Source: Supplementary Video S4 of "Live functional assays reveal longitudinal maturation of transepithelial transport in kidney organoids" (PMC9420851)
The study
The authors grow kidney organoids from human pluripotent stem cells (H9 embryonic or BJFF.6 induced; the line filmed here is not stated), attach them to Geltrex-coated plates or chamber slides, and film how tubules handle a fluorescent dye under a confocal microscope at 37°C and 5% CO2.

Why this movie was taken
To compare proximal tubules in organoids of two ages, side by side: (A) left, day 21 of differentiation; (B) right, day 49. Green is rhodamine 123 (Rh123, 10 µM), a fluorescent substrate of the efflux transporter MDR1 (P-glycoprotein), added to the medium immediately before imaging. Red is fluorescent wheat germ agglutinin (WGA), a lectin added overnight beforehand to help find tubular structures. No inhibitor is mentioned. Images in this assay were taken every 2 min. The printed clock runs from 00:02 to 00:32, probably hours:minutes, although the caption says 20 min incubation. The scale bar value is not legible.

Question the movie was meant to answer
Where does Rh123 signal appear over time in and around the tubules, and does this differ between the two ages?

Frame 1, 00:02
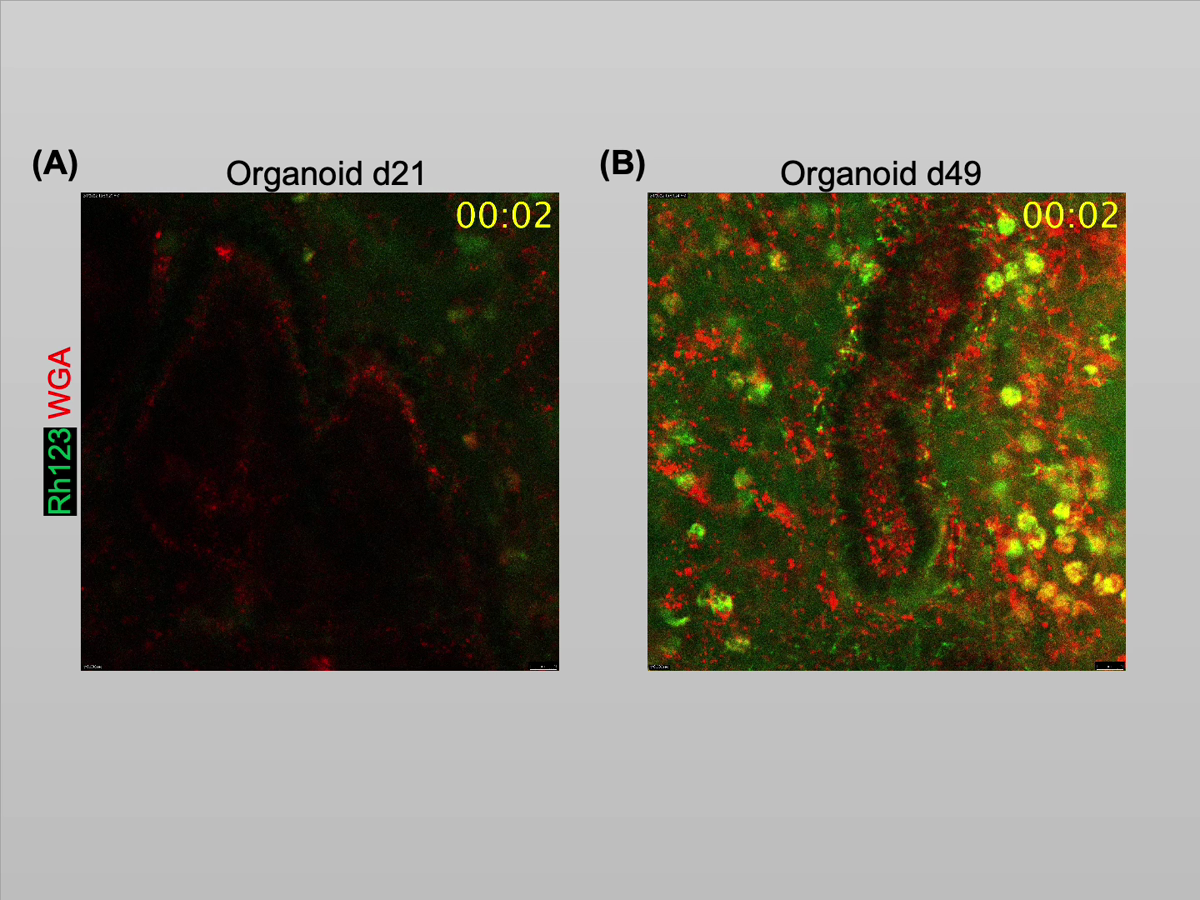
Each panel shows kidney organoid tubules, epithelial tubes whose basal side faces the stroma and whose apical side faces a closed lumen. In proximal tubule, MDR1 sits in the apical membrane and uses ATP to pump cationic and amphipathic molecules out of the cell (PMC3857058). Rh123 is such a cation. It diffuses across membranes, is also carried by organic cation transporters including OCT2, and mitochondrial membrane potential concentrates it (PMC4932475); OCT2 lies on the basolateral side of proximal tubule cells (PMC8763702). Dye from the medium must therefore pass the stroma and enter the epithelium before MDR1 can export it, so the assay asks whether Rh123 builds up in the cells, the lumen or neither, and whether age matters.

At this point the dye has reached the stroma but hardly the tubules. At day 49 Rh123 lies throughout the surrounding tissue and in scattered round cells, while the tubule wall remains a dark band around a core of WGA puncta, probably lumen or apical cytoplasm with endocytosed lectin. One small spot in the core at the blunt end already holds more dye than its surroundings. Some round cells carry both signals and may be dying or autofluorescent. At day 21 WGA traces the contours of two folded tubule profiles, and only faint Rh123 lies beside them. That weaker signal could reflect slower dye access, deeper imaging or display settings, so it says nothing yet about transport.

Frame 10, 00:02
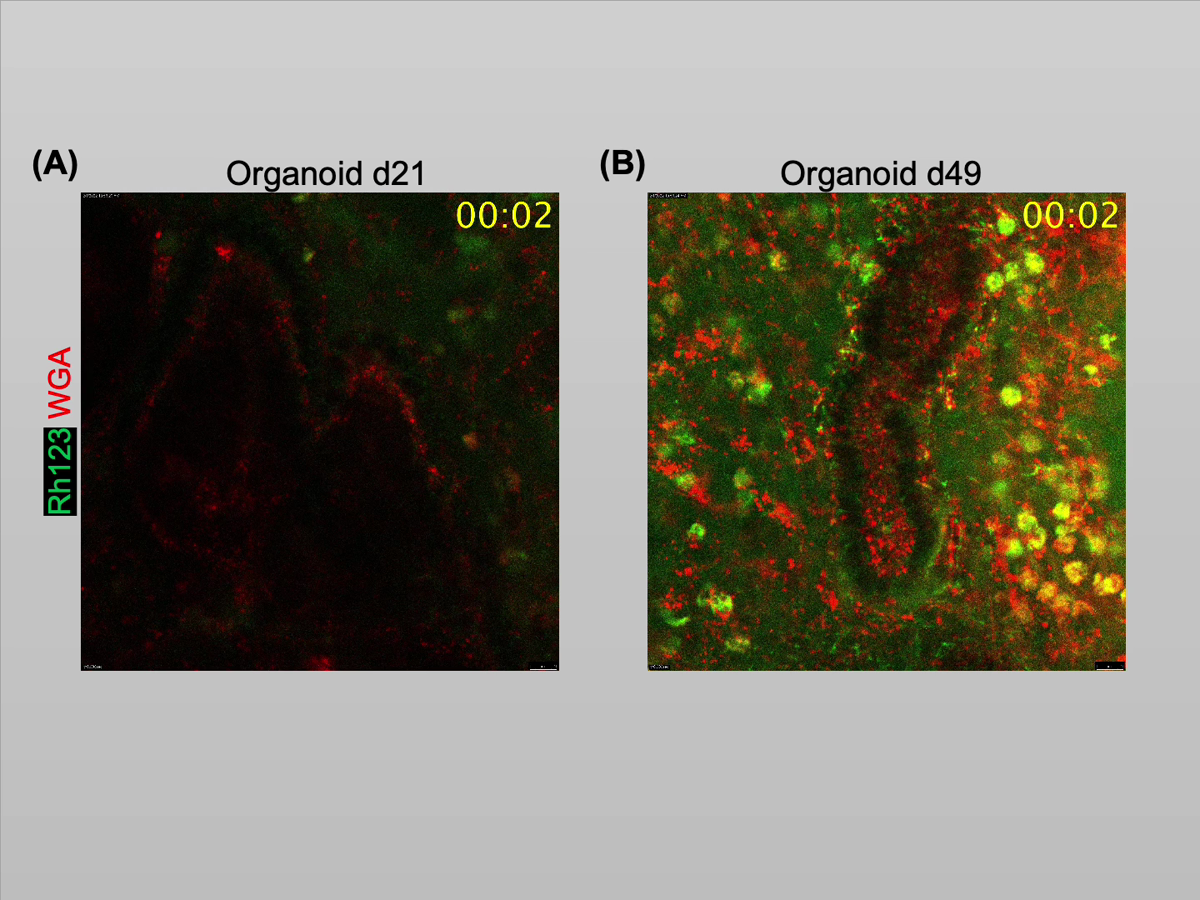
The clock still reads 00:02, so this is the same time point held on screen. Neither organoid has had time to move dye, and the unchanged picture gives no information about transport rate. It serves as the baseline: Rh123 lies in the stroma and its round cells, while the tubule walls at both ages are still nearly free of it.

One detail will help in reading later frames. At day 21 a dark band separates much of the WGA contour from the Rh123-containing stroma, like the dark wall around the WGA-rich core at day 49. That band is probably the epithelium, which would make the WGA line its apical border and the dark space inside it a wide lumen, though WGA alone cannot prove this. Dye entering the cells should then appear first in the dark bands, and exported dye on the inner side of the WGA line.

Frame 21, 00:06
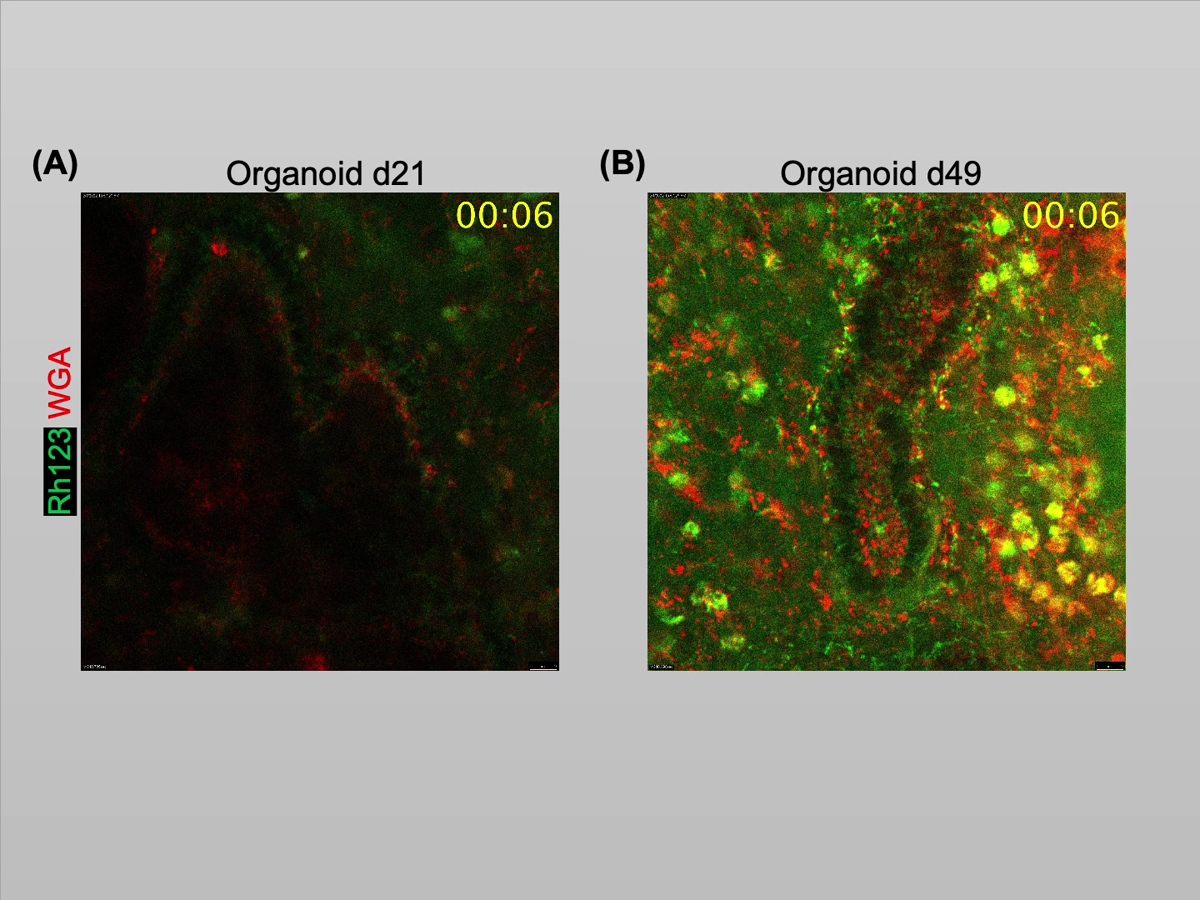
Rh123 is now entering the tubule cells at both ages, and their signal rises faster than that of the stroma supplying them. At day 49, thin, thread-like stromal profiles beside the basal surface and below the blunt tubule end have brightened, probably elongated interstitial cells whose polarised mitochondria take up the cation. The core has gained nearly four-fifths over its starting signal, against about a fifth for open stroma, and fine Rh123 spots appear among the WGA puncta; it is still dimmer than the stroma. The compact spot at the centre of the blunt end has nearly doubled. It could be a small pocket of lumen or a dye-loaded cell. The wall between core and stroma stays darkest, probably because nuclei occupy it, with faint streaks at its outer edge.

At day 21, Rh123 along the WGA contour has about doubled while the stroma gained roughly a third, so the smaller fold already matches its surroundings. Dye outlines rounded dark gaps on the stromal side of the contour, probably nuclei, which places it inside the epithelium. The space within the WGA line remains much darker. Uptake into cells is visible, but transport by MDR1 is not yet demonstrated at either age.

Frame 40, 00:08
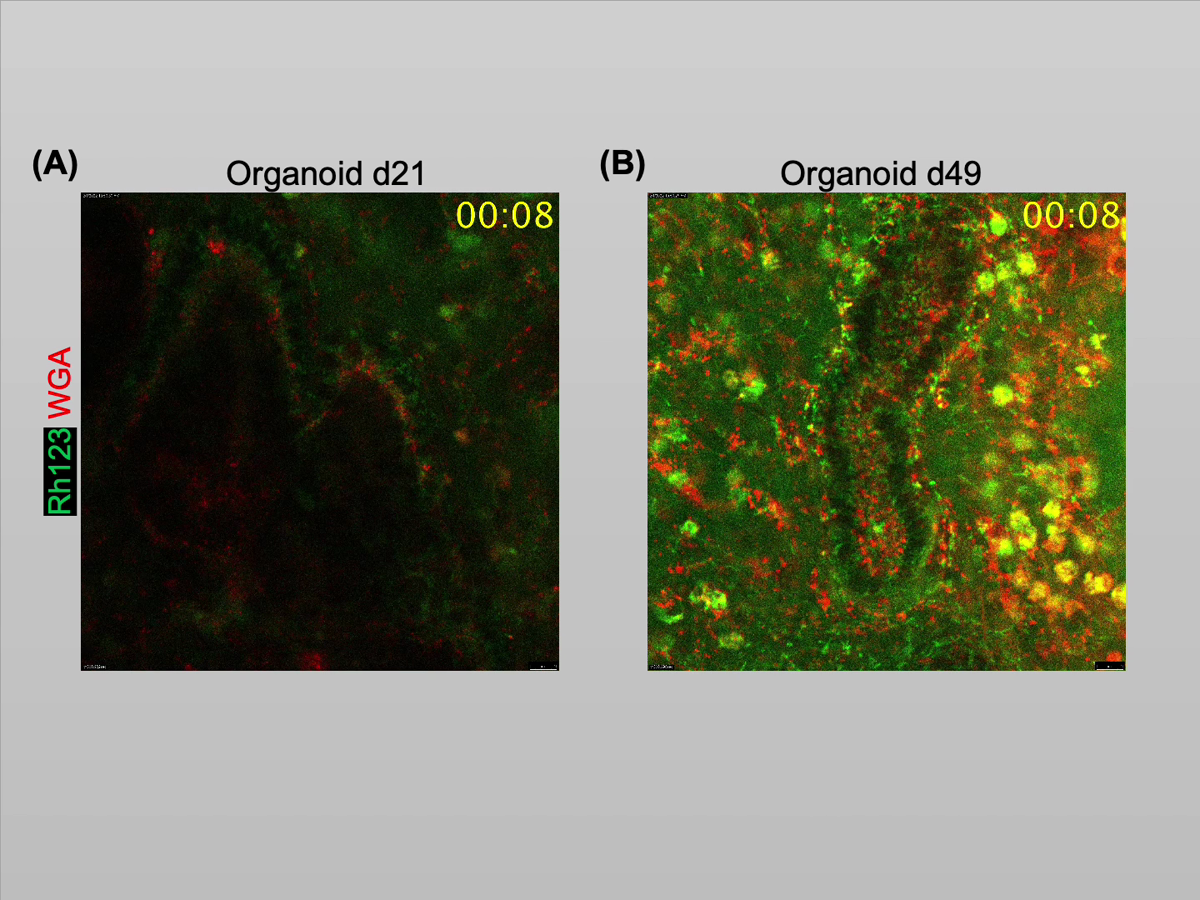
The tubule cells keep taking up Rh123 at both ages while the stroma around them gains much less. At day 49 the core rises by about a fifth in these two minutes and the stroma by little more than a twentieth. The basal edge looks more finely streaked, especially along the blunt end, probably as mitochondria in the basal cytoplasm start to hold the cation. The core's dye lies as fine spots among WGA puncta whose own signal is nearly steady, so the shift toward Rh123 reflects added dye. This pattern is compatible with dye crossing the cells and being exported apically, but dye held in apical cytoplasm would look similar.

At day 21 the epithelium gains about a quarter, against a few per cent in its stroma, and the crown of the smaller fold now stands out from the tissue around it. The dye follows the WGA contour and surrounds the dark, probably nuclear gaps behind it, so these younger cells are concentrating it too. The enclosed space gains slightly but is less than half as bright as the stroma, so luminal accumulation is not evident.

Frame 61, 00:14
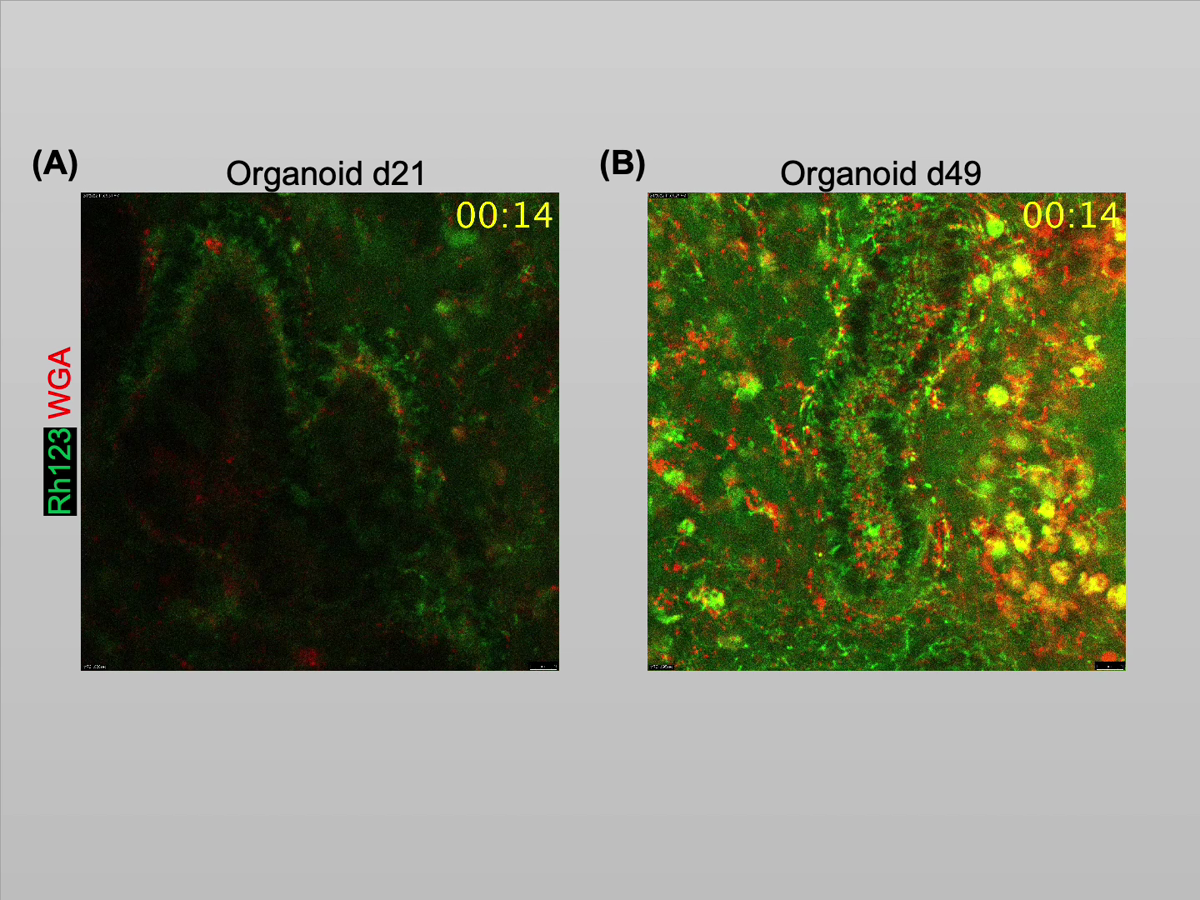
The tubule cells at both ages now hold more Rh123 than the stroma around them, so they are concentrating the dye. At day 21 the epithelium gains some 70% in six minutes while the stroma gains about a fifth. Fine streaks run perpendicular to the WGA border between dark, probably nuclear gaps; they are probably mitochondria aligned along the apicobasal axis of tall cells. A separate patch of streaky, dye-holding cells beyond the smaller fold is brightening too, probably another piece of epithelium. Inside the WGA line a compact profile between the folds takes up dye and may be a cell in the space, while the space itself gains a weak, even haze.

At day 49 the basal streaks sharpen and the core gains about half again, its upper part resolving into many small, separate spots. A filled lumen should look more even, so the spots may be apical cytoplasm or membrane cut face-on, although export into a narrow lumen remains possible. The mid-wall stays dark in patches, probably because nuclei there take up little of the cation. WGA puncta lose a little contrast in the lower core but gain it in the upper core, so a small change of focal plane is possible.

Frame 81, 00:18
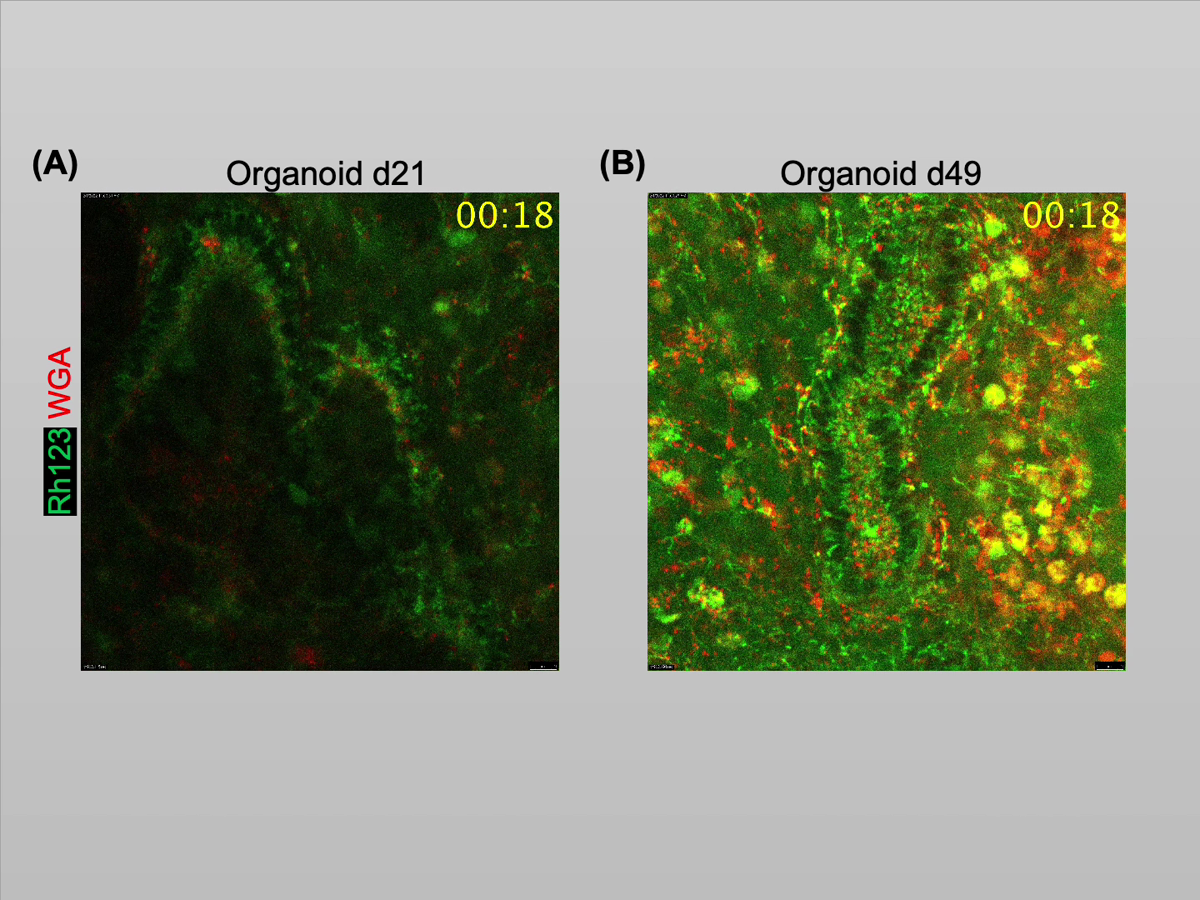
The epithelium at both ages is still accumulating Rh123 while its surroundings change little, so the gain now lies mainly in the tubules. The day-49 core brightens by about a fifth along its whole length, and its spots become denser and sharper. Fine streaks reach from the core into the wall and divide the dark band into separate gaps, probably nuclei with dye-loaded mitochondria packed between and above them. This continuity suggests that much of the core signal is apical cytoplasm. MDR1 may also be exporting dye into a narrow lumen, but no evenly filled lumen is resolved, and without an inhibitor the two cannot be separated.

At day 21 the epithelium rises by more than a quarter, joining into a continuous, streaky layer along the WGA border, and the smaller fold is now about twice as bright as its stroma. The younger cells therefore keep pace with the older ones. Within the WGA line the compact profile between the folds brightens clearly and a broader patch appears under the larger fold. The rest of the space shows a soft, even haze that rises in step with the epithelium, so it could be dilute exported dye or out-of-focus light from the bright cells.

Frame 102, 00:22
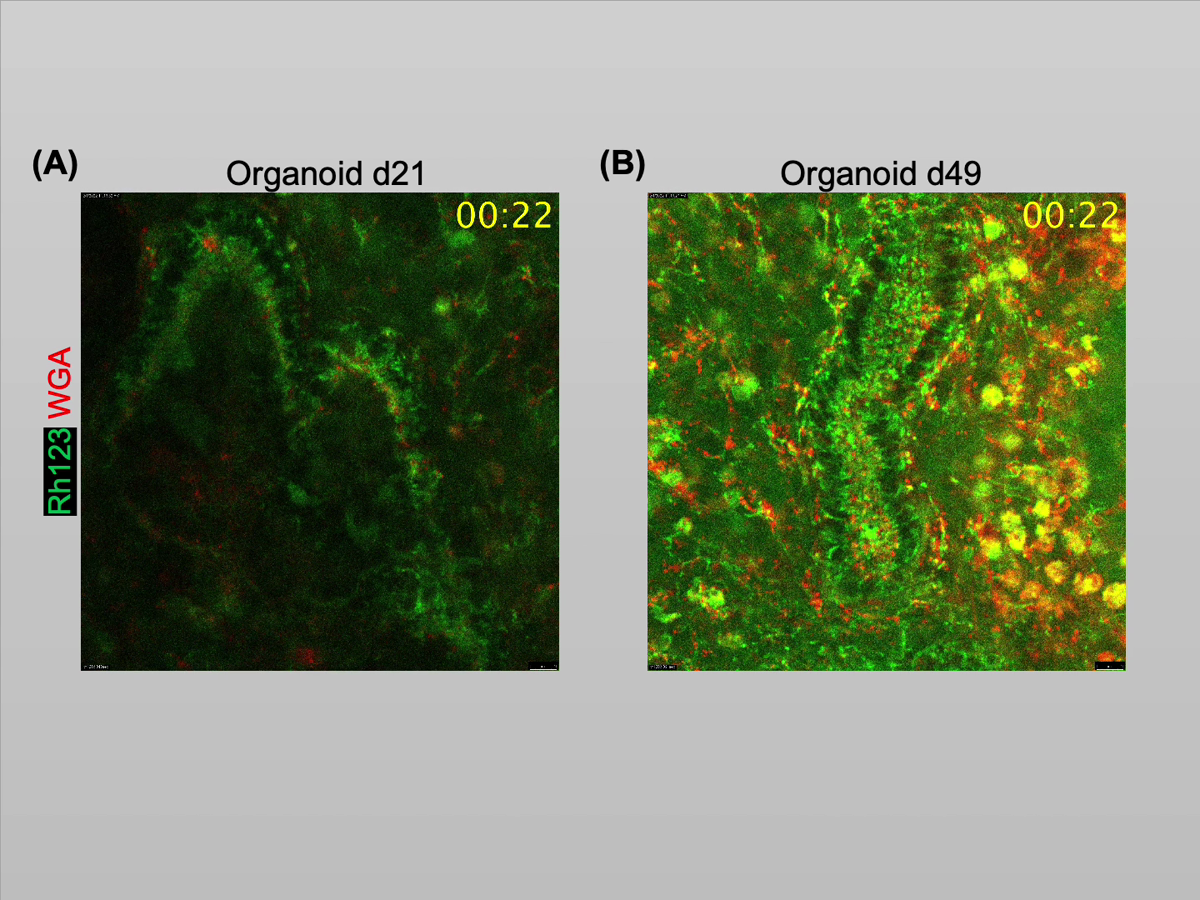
The tubule cells at both ages are still taking up Rh123 and have not reached a plateau, although the stroma and round cells around the day-49 tubule have nearly levelled off. Dye supply from outside is therefore roughly steady there, and the continued gain probably reflects slow trapping in mitochondria, export into the lumen, or both. The day-49 core brightens along its length, its upper spots growing denser and reaching closer to the dark nuclear gaps. The core remains granular, so apical cytoplasm still explains it at least as well as a filled lumen.

At day 21 the epithelium gains about a fifth in four minutes, while its stroma gains only about a twentieth. The layer along the WGA border becomes brighter and more continuous, with a soft inner edge along one limb of the larger fold. Like the older tubule, this epithelium shows dye at its basal and apical sides with a dark, probably nuclear, zone between. The space inside is far dimmer than the cells but has risen to roughly three-quarters or more of the stromal signal. Some luminal delivery is therefore possible, although light from the bright epithelium could add to the haze.

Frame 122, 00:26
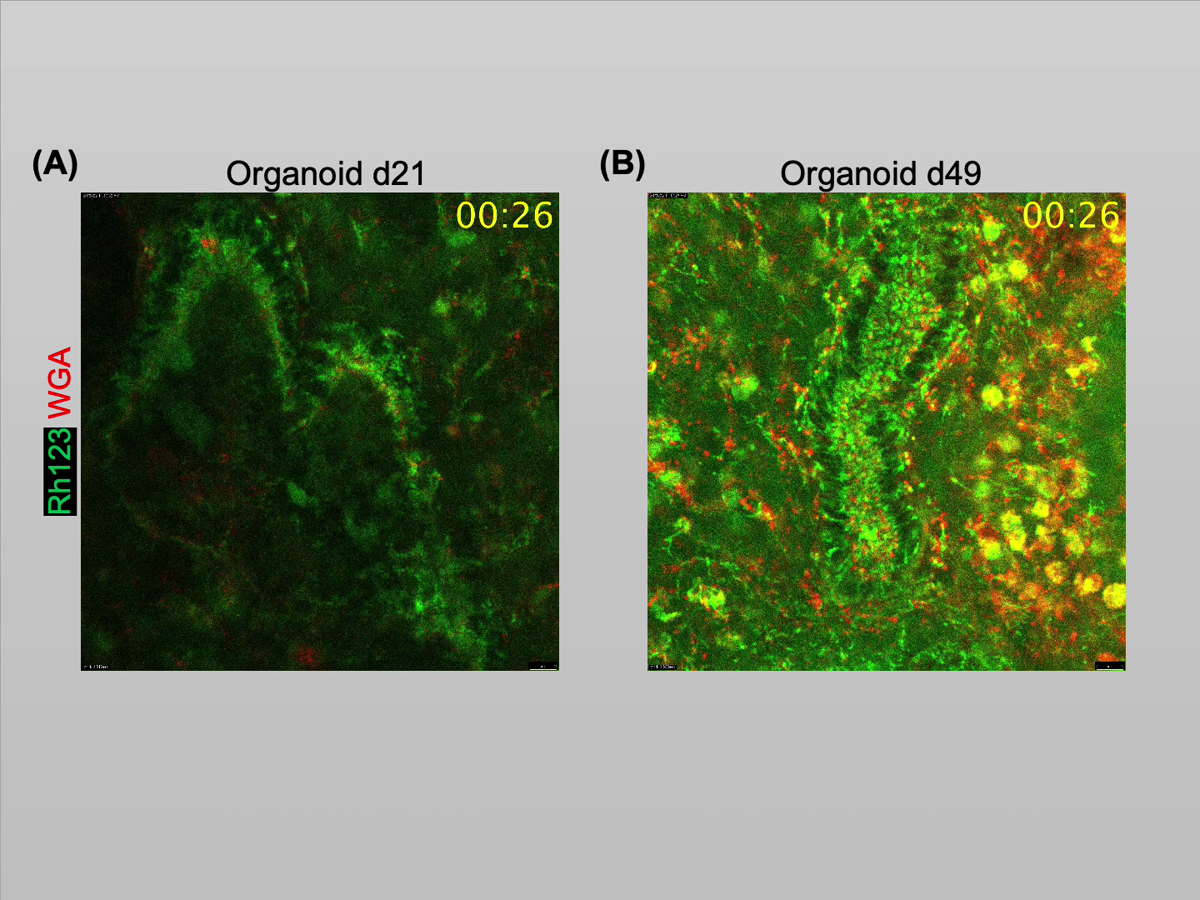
The tubule cells keep accumulating Rh123 at both ages. At day 49 the gain again falls mainly in the epithelium and core, while most surrounding round cells barely change. The core's spots are brighter and more crowded along its length, and the signal between them rises as well. Streaks running from the core between the dark nuclear gaps stand out more clearly. Rh123 spots remain mixed with WGA puncta across the core's full width. That favours mitochondria in apical cytoplasm, cut obliquely or face-on, over an open lumen of dissolved dye. The filling between spots could come from crowded cytoplasm, from cells above and below, or from dye exported into a narrow lumen among them.

At day 21 the gain is at least as large in proportion. The epithelium rises by nearly a fifth, clearest at the smaller fold, and the patch of dye-holding cells beyond it brightens too. The space inside the smaller fold is now about as bright as the stroma, with an even rather than spotted signal. Dissolved dye in a wide lumen would look like this, but so would out-of-focus light. Both ages therefore show uptake and retention; MDR1 activity remains unproven without an inhibitor.

